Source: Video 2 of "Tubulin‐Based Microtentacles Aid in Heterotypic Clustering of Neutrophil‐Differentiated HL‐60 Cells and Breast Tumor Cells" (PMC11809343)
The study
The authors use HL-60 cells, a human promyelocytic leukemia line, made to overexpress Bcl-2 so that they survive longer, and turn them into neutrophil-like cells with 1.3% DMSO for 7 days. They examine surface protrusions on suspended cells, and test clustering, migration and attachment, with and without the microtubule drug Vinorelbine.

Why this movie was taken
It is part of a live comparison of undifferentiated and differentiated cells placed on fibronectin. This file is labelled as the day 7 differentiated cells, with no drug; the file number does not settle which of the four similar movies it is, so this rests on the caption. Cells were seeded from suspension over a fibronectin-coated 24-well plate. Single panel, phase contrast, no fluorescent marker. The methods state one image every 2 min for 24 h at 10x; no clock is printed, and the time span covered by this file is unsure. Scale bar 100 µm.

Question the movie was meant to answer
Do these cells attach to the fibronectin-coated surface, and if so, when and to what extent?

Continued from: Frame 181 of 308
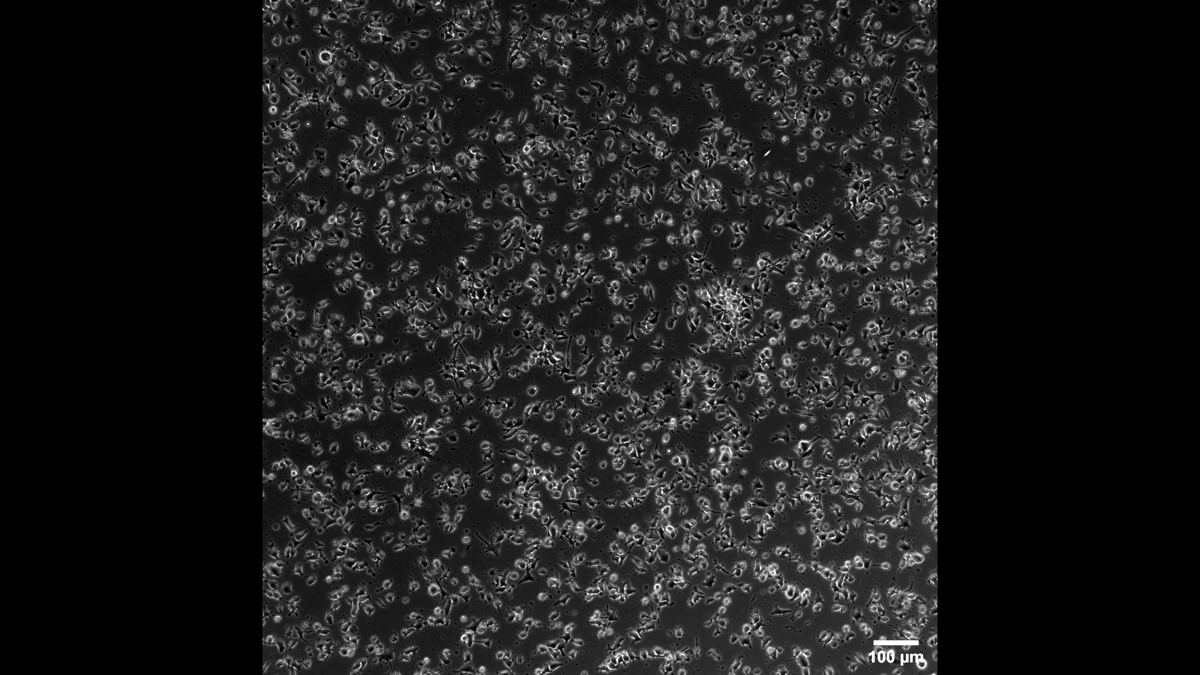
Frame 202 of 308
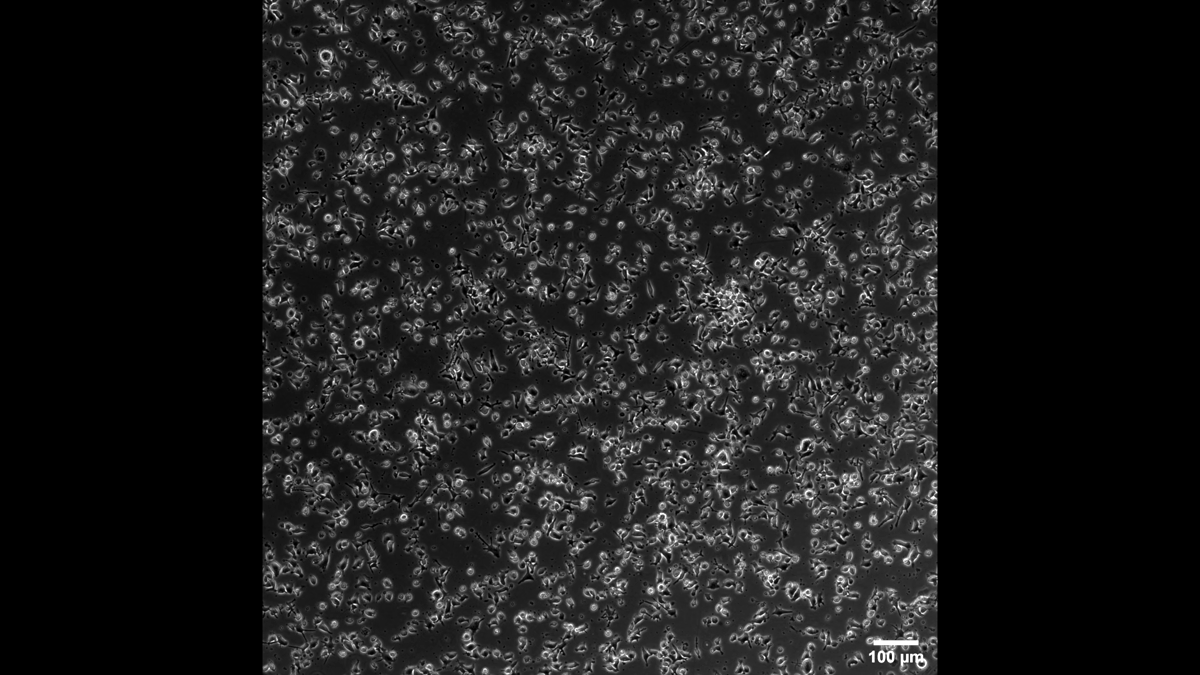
The cells have passed their flattest state and some begin to round up while still on the surface: compact, haloed cells, rare until now, start to become commoner, though angular and tailed cells still predominate. Local patches hold less between images, so looser grip and partial rounding rise together. Contraction outpacing adhesion, or a switch toward a more compact crawling form, could both do this. The row along the bottom edge breaks up early in the interval, so that grouping was brief, whereas cells gather more tightly in a patch left of the main clump. Cell–cell contacts here are probably weak enough for crawling to pull apart.

Several flat, spiky cells in the lower left, and the long extension above the clump, keep their places while others pass. Strong spreading may therefore trade speed for grip: many integrin contacts pulled in opposing directions would hold a cell still.

The main clump's core looks compact and bright again, with fewer cells extending below it, so my earlier reading of a steady gain of substrate adhesion over cohesion was too strong; its edge probably fluctuates as cells join and leave. The anchored large cell below it becomes more angular without moving away, and the very large sphere at upper left stays unspread.

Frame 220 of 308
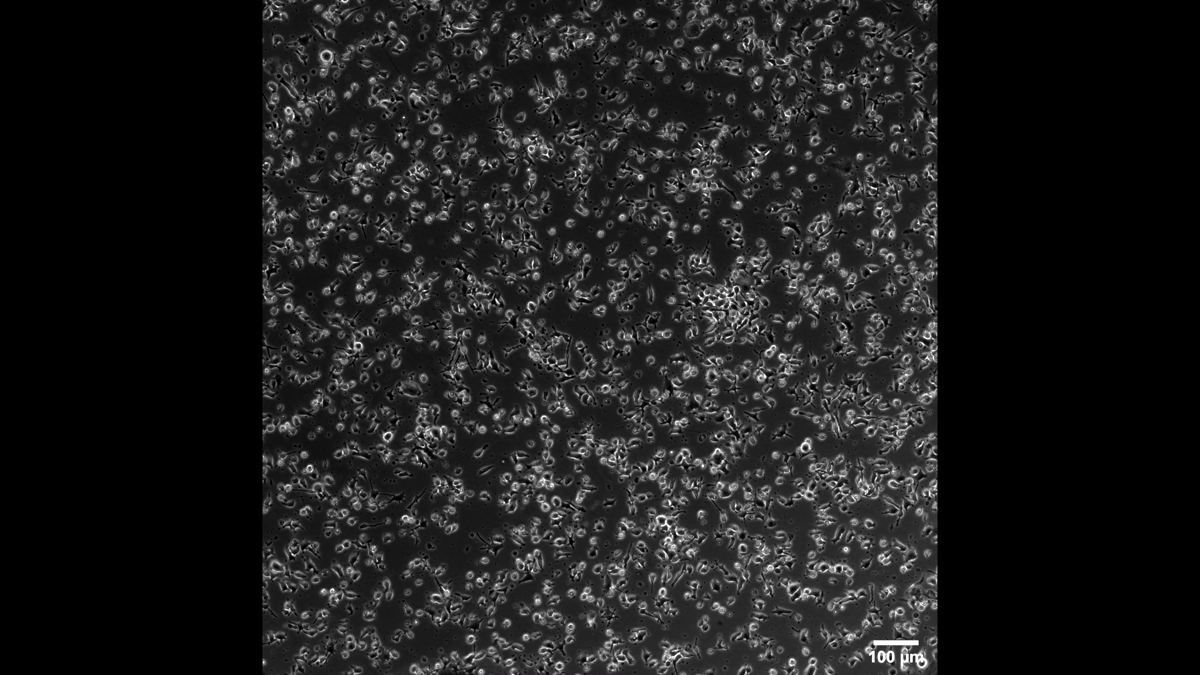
The cells stay on the fibronectin, but spreading is now partly reversing. Compact, haloed cells keep rising, the flattened area shrinks slightly, and neighbours rearrange quickly. The patch left of the main clump opens up around a persistent long, thin cell, and the loose group above the clump thins. These cell–cell contacts are therefore short-lived, and crawling probably pulls them apart.

The main clump stays compact at first, then broadens late in the interval, and its members become individually outlined with gaps between them. Its cells have probably flattened or shifted outward onto the fibronectin, though earlier recompaction warns that this may reverse.

A single large cell shows the reversal clearly. The cell to the right of the anchored one draws in its remaining angular edges, becoming blocky and then round and bright without leaving its place. Myosin-driven retraction with some contacts retained would explain this; rounding before division is possible, but no division is seen. Rounding therefore need not mean detachment. The very large sphere at upper left remains unspread.

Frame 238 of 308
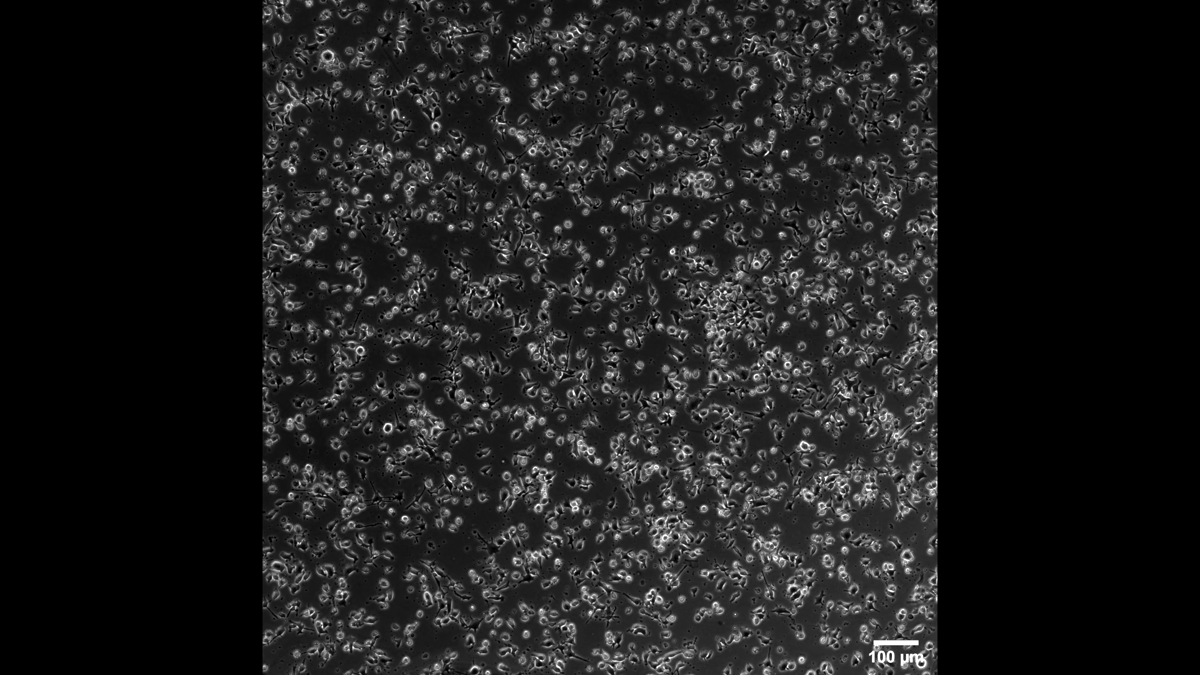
The shift toward compact cells continues: more haloed, rounded bodies now lie among the angular and tailed ones, and fewer than half of local patches hold between images. The cells cover about as much ground as before, so they have probably drawn in rather than left, though new arrivals cannot be excluded. Loose groups still form and dissolve: compact cells gather around the thick pair low in the field and in a patch just above the main clump, while other ground empties. Brief cell–cell adhesion, or local chemical signals, could slow passing cells there.

The main clump has not recompacted. Its members stay individually outlined and dark-bodied, and a loose strand of cells extends below it by the end, so the flattening seen earlier has lasted through this interval, though cells may also be joining or leaving.

The large cell that had rounded up becomes blockier again, in place and without dividing. Repeated retraction and partial respreading over retained contacts now looks likelier than rounding for mitosis. The long, thin cell left of the clump holds its site, and the very large sphere at upper left stays unspread.

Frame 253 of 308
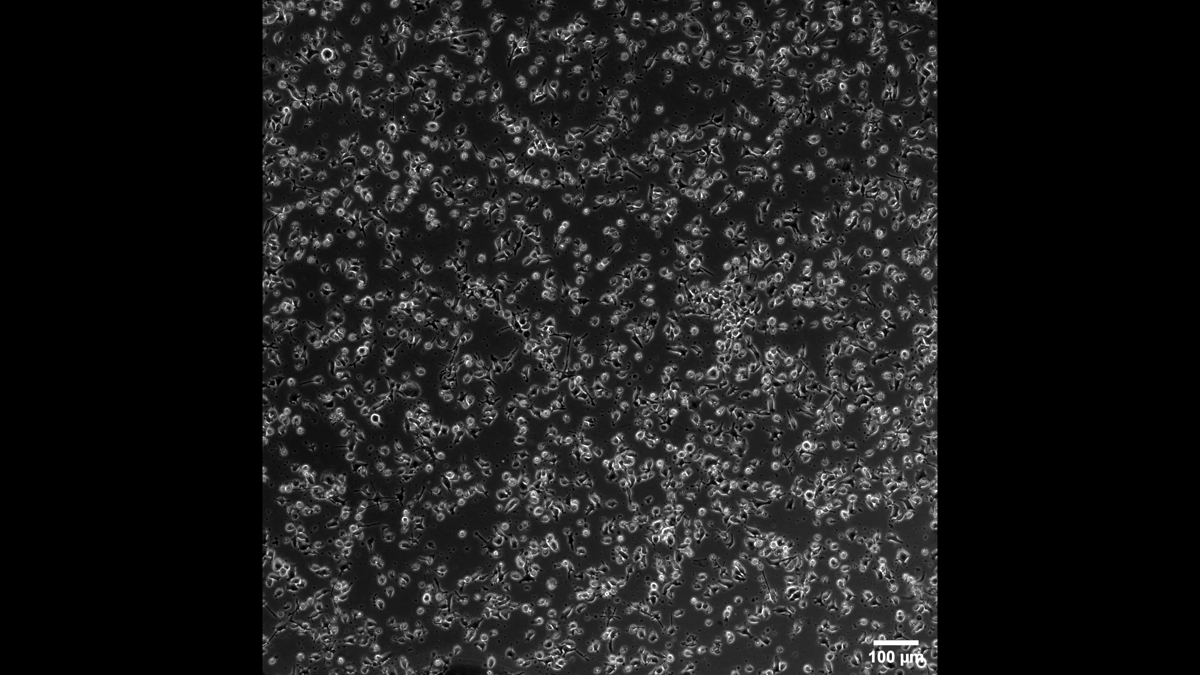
The cells remain on the surface and mobile, and the rounding trend pauses: compact cells, now about twice as common as at the flattest stage, stay mixed with angular and tailed ones while most neighbourhoods rearrange. The patch just above the main clump breaks up, and the compact cells around the thick pair low in the field thin out but do not all leave. Any signal or adhesion holding cells there is therefore probably weak or brief.

The main clump gradually narrows from a broad patch into an irregular strand running downward, with individual cells still outlined. Unlike the earlier recompaction, this looks like members crawling away or redistributing along the strand, though their paths cannot be followed.

The large cell right of the anchored one alternates between blocky, pointed and round shapes in place, without dividing, which further supports contractile cycling over retained contacts. A bright, thick cell at far left moves steadily by about 35 µm, roughly two of its own diameters, so displacement does not require full spreading. The long, thin cell left of the clump and the very large, unspread sphere at upper left hold their sites.

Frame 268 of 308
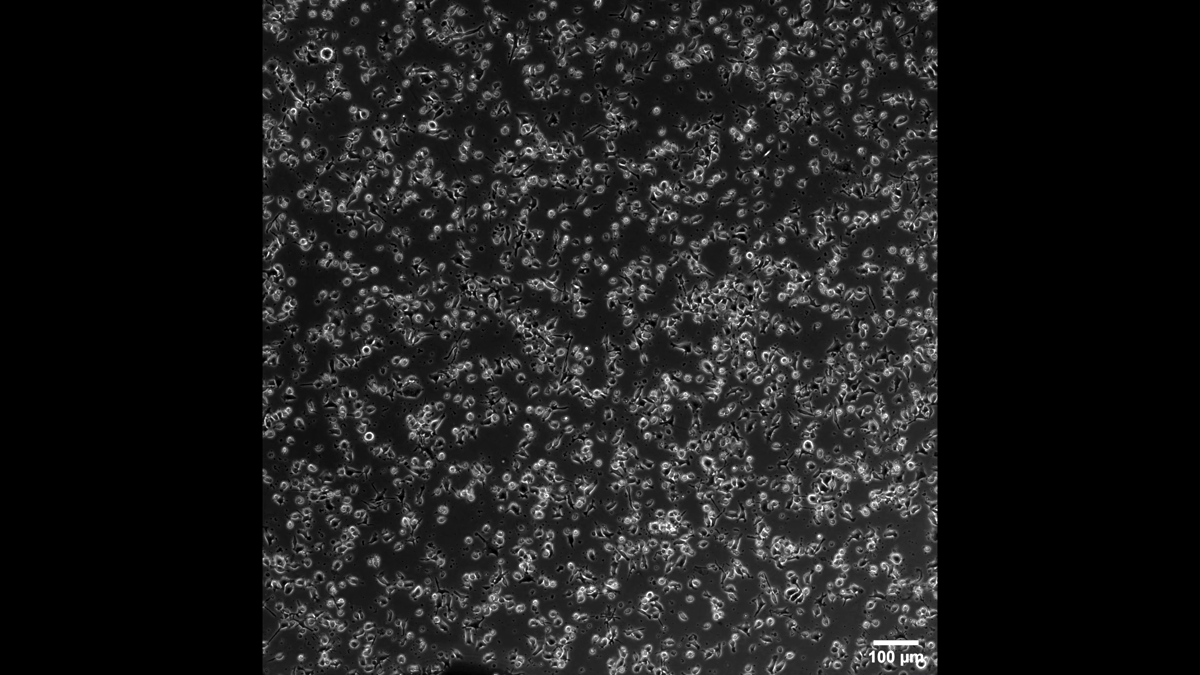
The cells remain on the surface and mobile, with compact, haloed forms becoming a little commoner again, and one gathering stands out. In the lower right, just below the bright, thick cell that keeps changing shape in place, a loose group already lay beside another large cell. By the middle of the interval its members tighten into a compact rosette at that cell's edge, which is still there at the end. In other work, neutrophils swarm through relayed attractants such as LTB4 (PMC7372224), and DMSO-differentiated HL-60 cells can swarm toward yeast particles, though less orderly and into smaller swarms than primary neutrophils (PMC7804120). Here, local signalling, adhesion to the large cell or chance crowding could each explain so small a group, and no long-range convergence is evident.

The main clump broadens again across its upper part while the strand below loosens, so the narrowing I described was another reversible rearrangement rather than the start of dispersal. The bright, thick cell at far left moves about another 40 µm, roughly two diameters, without spreading. The long, thin cell left of the clump and the very large sphere at upper left stay in place, consistent with lasting contacts.

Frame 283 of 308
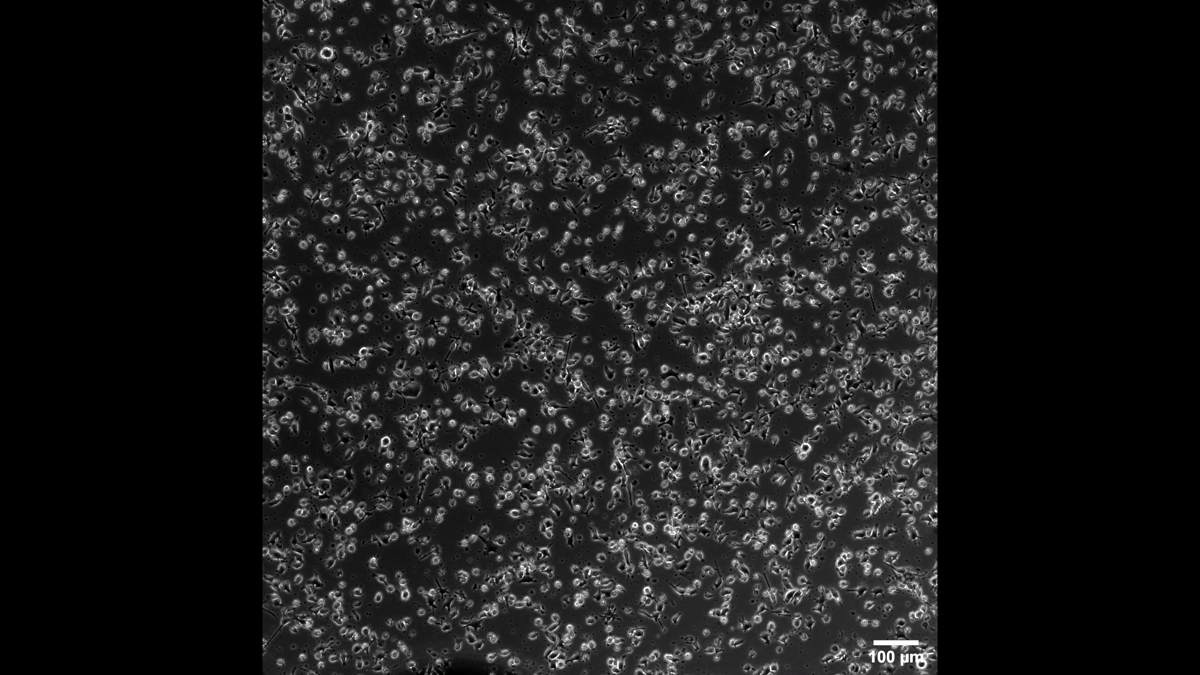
Rounding continues slowly among mobile cells that stay on the surface: compact, haloed bodies are commoner than at the start of the interval, and neighbours still rearrange fast. The rosette in the lower right proves short-lived. Its cells loosen early in the interval and are mostly dispersed by the middle, while the large cell beside them stays in place. That fits chance crowding, weak adhesion or a brief local signal better than self-amplifying swarming, in which recruited neutrophils would be expected to draw in more. The compact cells around the thick pair low in the field also thin out, so passing cells probably release such contacts readily.

A three-armed cell beside the bright, shape-changing cell holds both site and shape while neighbours pass, probably because its arms pull against one another through separate integrin contacts. The bright, thick cell at far left shows the opposite: it stays nearly still, then moves almost two diameters late on without spreading, by weakly adherent crawling or nudging. The main clump remains broad and loosely packed, and the very large sphere at upper left stays unspread.

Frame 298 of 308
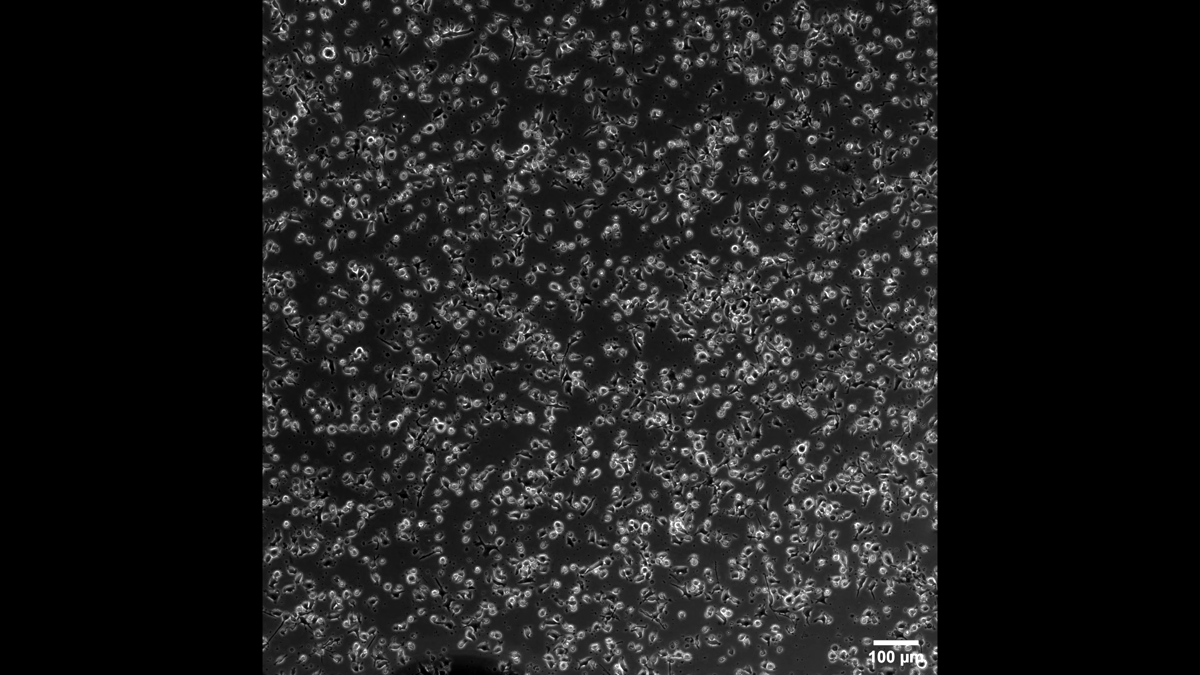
The cells remain on the surface and mobile, with partly rounded, haloed forms now common among the angular and tailed ones while most neighbourhoods rearrange. In sparse ground to the right of the thick pair low in the field, cells gather into a small knot by mid-interval and have largely separated by its end. This repeats the rosette's fate on a smaller scale, again favouring weak, brief cell–cell contact over self-amplifying recruitment.

The bright, shape-changing cell still alternates between rounded and pointed forms in place. The three-armed cell beside it keeps its site for most of the interval but can no longer be clearly recognised by the end. It has probably retracted, let go or been obscured by passing cells, so balanced traction may hold a cell for long periods without being permanent.

The main clump stays broad and loosely packed. The long, thin cell to its left and the very large, unspread sphere at upper left still hold their sites.

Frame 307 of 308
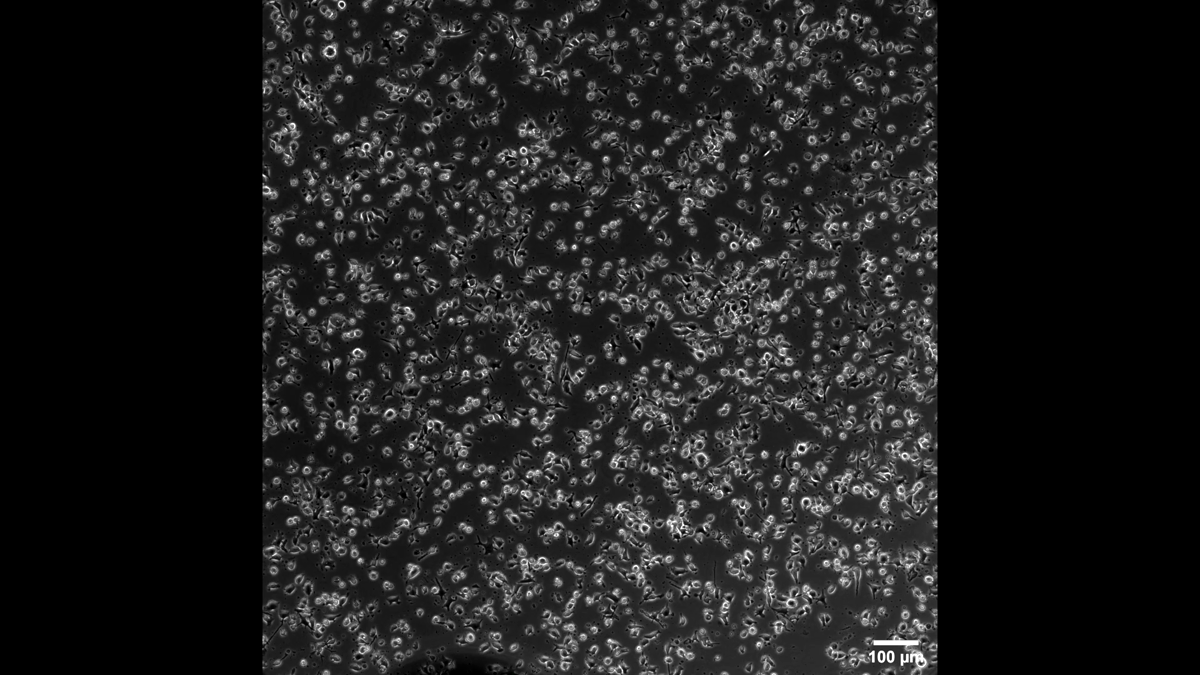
The cells end the movie on the surface and mobile, but less spread than at their flattest: angular and tailed forms persist beside many compact, haloed ones while most neighbourhoods rearrange. A row of compact cells at the left loosens by the end, while others gather beside the thick pair low in the field, again suggesting brief cell–cell contact.

Beside the bright, shape-changing cell, a dark, armed cell is visible again. If it is the same three-armed cell, my suggestion that it had let go was premature; it may only have been obscured or briefly retracted. The long, thin cell left of the main clump and the very large, unspread sphere at upper left still hold their sites.

So these cells do attach: spreading was under way in a few at the start, became predominant by about frame 52 and was near its fullest from about frame 121 to 181. From then compact cells roughly tripled, to about a third of their starting number, while the hold between images loosened. Partial retraction by cells that remain attached, as one large cell showed, is the likeliest reading; ageing cells losing grip, or new arrivals, could contribute. Without detachment or washing, the adhesion of compact cells cannot be judged from shape alone.

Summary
Differentiated HL-60 cells settled, gripped the fibronectin, flattened, and later became more mobile and partly rounded. Integrins coupled to actin and myosin probably drive this, though no molecule is labelled. At frame 1 most cells were compact spheres, some still above the focal plane, and a few had already spread. Spreading rose gradually across the field, including in isolated cells. Compact, haloed cells fell from about 450 to 150 by frame 31, 100 by frame 52 and 50 by frames 121 to 181. The cells were held most firmly near frames 67 to 85, when about four-fifths of local patches stayed put between images.

From about frame 139 cells moved more, and from about frame 190 compact cells rose again, to about 150 by frame 307, while the flattened area shrank. Movement had no shared direction, which suits individual crawling. Small groups formed and dissolved. The main clump kept its site but changed from a thick core to a loose patch, with reversals.

Each image is held for three frames, so the file has 103 images. At 2 min per image, frames 31, 52, 121 and 307 fall about 20, 34, 80 and 204 min after the first. If the file instead spans the stated 24 h, the step is about 14 min and they fall at about 2.4, 4, 9.4 and 24 h. The movie does not settle which, and seeding time is unknown.

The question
Yes, these cells attach, and most do so. Spheres give way to flattened, pointed cells by frame 31, a spread majority by frame 52, and the fullest spreading near frames 121 to 181. Some cells had spread before the first frame, so true onset is missed. The extent is not a fixed plateau: the late rise in compact cells returns about a third of the starting number. The counts cover only clearly compact cells, so they give a trend, not an attached percentage; compact cells may be weakly held, and no wash tests this. In the study's undifferentiated movie nearly all cells stay round to the end, with only occasional flat ones, which supports a role for differentiation. An uncoated surface would be needed to show that fibronectin matters.

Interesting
1. Spreading partly reverses. Compact cells triple after frame 190 while cells become more mobile, and the PBS-treated movie shows a similar rebound. The change is fairly certain; retraction over kept contacts, loss of grip with age, or late arrivals are guesses. Test by tracking single cells with a viability marker and a wash late in the experiment.

2. Some cells hold their sites while neighbours pass (the long, thin cell left of the main clump, frames 181 to 307). One large cell keeps its site all movie while it goes from round to flat and back, without visible division; another at upper left never spreads. Opposing traction could pin them, and large cells could be polyploid or incompletely differentiated. Behaviour is fairly sure, cause and identity are not. Test with traction force microscopy, paxillin imaging, DNA dye and CD11b staining.

3. Small, immobile dark specks accumulate on bare fibronectin, from about 70 per mm² at frame 10 to over 300 late, but hardly in the undifferentiated movie. They are probably fragments left by retracting tails, or debris. The accumulation is fairly clear, the origin a guess. Test with a membrane dye.

4. Gatherings such as the rosette near frame 268 disperse by frame 283. Recruitment may be weak or self-limiting, or crowding may be chance. Test by tracking against a random-motion model, then blocking LTB4 receptors or β2 integrins.

